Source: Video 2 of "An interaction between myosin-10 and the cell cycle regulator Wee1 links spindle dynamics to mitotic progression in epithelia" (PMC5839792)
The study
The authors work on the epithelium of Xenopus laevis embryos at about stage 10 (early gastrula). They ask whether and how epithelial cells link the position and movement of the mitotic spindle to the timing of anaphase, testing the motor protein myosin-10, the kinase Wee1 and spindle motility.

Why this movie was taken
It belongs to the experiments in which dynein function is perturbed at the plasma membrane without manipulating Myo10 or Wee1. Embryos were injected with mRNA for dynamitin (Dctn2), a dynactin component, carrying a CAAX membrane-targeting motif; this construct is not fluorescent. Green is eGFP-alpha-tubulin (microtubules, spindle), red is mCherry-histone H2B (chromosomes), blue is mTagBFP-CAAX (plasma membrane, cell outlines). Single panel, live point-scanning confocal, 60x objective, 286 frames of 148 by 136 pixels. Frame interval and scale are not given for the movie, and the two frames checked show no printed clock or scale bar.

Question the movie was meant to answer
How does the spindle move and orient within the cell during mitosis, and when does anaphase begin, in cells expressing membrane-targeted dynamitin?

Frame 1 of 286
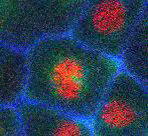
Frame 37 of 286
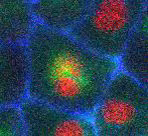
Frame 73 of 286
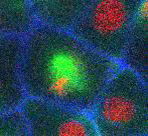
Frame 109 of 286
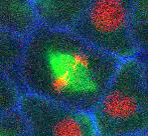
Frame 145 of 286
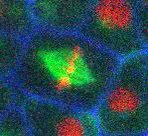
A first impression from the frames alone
The nucleus opens to tubulin one lobe at a time, with a sharp boundary between an invaded lobe and an intact-looking one. Frames: a notch with tubulin divides the chromatin. One lobe mixes with tubulin from about 33-49. The other stays compact, smooth and tubulin-poor until about 58, then fills within roughly 8-15 frames. A single continuous envelope, once torn, should let soluble tubulin into the whole nucleus quickly, so a lag of about 25 frames suggests either two membrane-separated compartments (a bilobed nucleus, or karyomere-like lobes as in early embryos) or chromatin too dense to invade. The neighbour, also notched, shows tubulin throughout its visible chromatin within about 8 frames (196-204), so the lag is not a rule even in this field. Dynein is known to help tear the envelope in other cells, so disturbed dynactin could slow opening, but that link is a guess.

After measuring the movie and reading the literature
Half a notched nucleus shuts out tubulin longer
In one dividing frog embryo cell, tubulin brightens over one half of a notched nucleus about two minutes before it enters the other half; the movie cannot prove why, but a microtubule aster sitting in a dent over the first half fits better than that half opening early.

What would settle this finding, an envelope marker with an import reporter in depth, is not in the movie. The evidence is one central cell, with one neighbour for comparison.

When a frog epithelial cell enters mitosis, its nuclear envelope opens and tubulin floods in. The first reader saw this happen one lobe at a time. The timing difference is real: tubulin over the upper lobe steps up at frames 36-38 in 8 of 8 points, while the lower lobe stays close to cytoplasmic level until about frame 57 and steps at 61-62 in 3 of 3 points. At 5 s per frame the lag is about two minutes. Saturation, repeated frames and a focus shift do not explain it. The lower lobe's late filling is best read as that region staying sealed.

Did the upper lobe open at frame 36, or was an aster lying in a dent over it? Tubulin and membrane signal fill the notch from the first frames, and tubulin over the upper lobe already exceeds that over the lower (78 against 62). The upper lobe then rises twice, the second time at 57-61 in 5 of 8 points and at 53-54 in two others. The neighbour gives a calibration: its aster, visibly in an indentation, also rises twice (frames 163 and 200), whereas 6 of 6 points in its nucleus have one main rise at 196-199. The upper lobe thus behaves like an aster site.

Several measurements go the other way. The first rise is fast and nearly simultaneous across the lobe, and overlaps chromatin instead of displacing it. In fixed regions the upper lobe loses histone fastest at frame 35 and the lower at frame 53, which suggests separate clocks, although the whole-cell histone falls most steeply at 64-72, after the second event. Chromatin pushed aside by an aster could also leave the plane early, so histone does not decide.

I favour one indented nucleus with an overlying aster, at about 58%. Two membrane compartments opening in turn, as in bovine zygotes (19 of 21 embryos), stand at about 25%. A local breach is less likely, since free tubulin should cross in seconds; dense chromatin is unlikely.

The paper prints this moment as the 0 s still of Fig. 5C and, in the passages I read, does not discuss it. The other movie has no tubulin, so neither repetition nor a dynamitin effect can be tested. Both lobes losing an import reporter together near frame 60 would confirm the aster reading; loss from the upper lobe at frame 36 would favour separate compartments.

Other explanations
1. Two membrane-separated lobes or nuclei opening in turn (about 25%; 0 of 1 cell with a membrane test). For: (i)-(iv) above, separate histone-loss times (35 and 53), and a gap that appears to divide the chromatin by about frame 33. Against: aster-like two-step trace in the upper lobe, tubulin overlap from frame 1, a chromatin bridge beside the notch at frames 1-17, and notched nuclei in two other cells.

2. One envelope opened locally at the upper lobe, with a fold or septum guarding the lower (about 12%). For: sharp boundary, two steps. Against: free tubulin should cross a few micrometres in seconds (general knowledge, not measured), yet the lower lobe stays dark for about 100 s.

3. Lower-lobe chromatin too dense to invade (under 3%). Equally bright upper-lobe chromatin (about 197-200) saw tubulin at frames 34-38, and the lower lobe fills with histone still about 175.

4. Bleed-through, focus jump, saturation or duplicate frames (about 2%). Checks speak against it; equally red lobes differ in green.

A dynamitin effect is untestable: no control tubulin movie was available.

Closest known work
Nearest to the novel reading: PMC8563290 (opened), bovine zygotes. Asynchronous envelope breakdown of two pronuclei in 19/21 embryos, lag 2.5-7.5 min. Same: two chromatin compartments opening in turn in one cytoplasm. Differs, and all that would be left as new: lobes of one notched nucleus in an embryonic epithelial cell, lag near 2 min, 1 cell, membranes unseen.

Nearest to the favoured reading: PMC10791920 (opened). Cites earlier work (Georgatos 1997, Beaudouin 2002, Salina 2002, Turgay 2014; none opened) on centrosome-mediated envelope invaginations at G2-M. On this reading little is new.

PMC8014196 (opened), review: pore disassembly, then dynein- and microtubule-driven forces make holes. Nothing on lobes in the passages read.

PMC7028370 (opened), starfish oocyte: rupture spreads from the equator as a wave after about 30 s; actin-driven.

PMC11222656 (opened), C. elegans: soluble tubulin concentrates in the nuclear volume at breakdown.

PMC5839792 (opened): source paper.

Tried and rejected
- Matching the tubulin increase to prior chromatin: overlap 0.38 upper first step, 0.42 lower, 0.65 neighbour's fill, 0.08-0.13 neighbour's aster. Not decisive: the upper increase peaks centrally, and the lower value is reduced by simultaneous gains over the upper lobe. The upper value lies between aster and fill.
- Rise rates: upper 14.0, lower 9.3, neighbour nucleus 11.5, neighbour aster 9.3; not decisive, and the upper value is closer to the fill.
- Histone loss gives conflicting answers: the whole-cell sum follows the second event, but fixed lobe regions lose it fastest at 35 (upper) and 53 (lower). I therefore do not rest the case on it.
- Histone texture: upper leads lower, but dimming inflates it.
- Two-step fits: some neighbour nuclear and lower-lobe points also gain from a second term, but a small or negative one (up to 25 grey levels), apart from the aster site; several sit at the -20 fit bound.
- Dense chromatin, focus change and bleed-through rejected on the measurements above.
- Searches for lobe-by-lobe breakdown and Xenopus karyomeres gave no direct match.

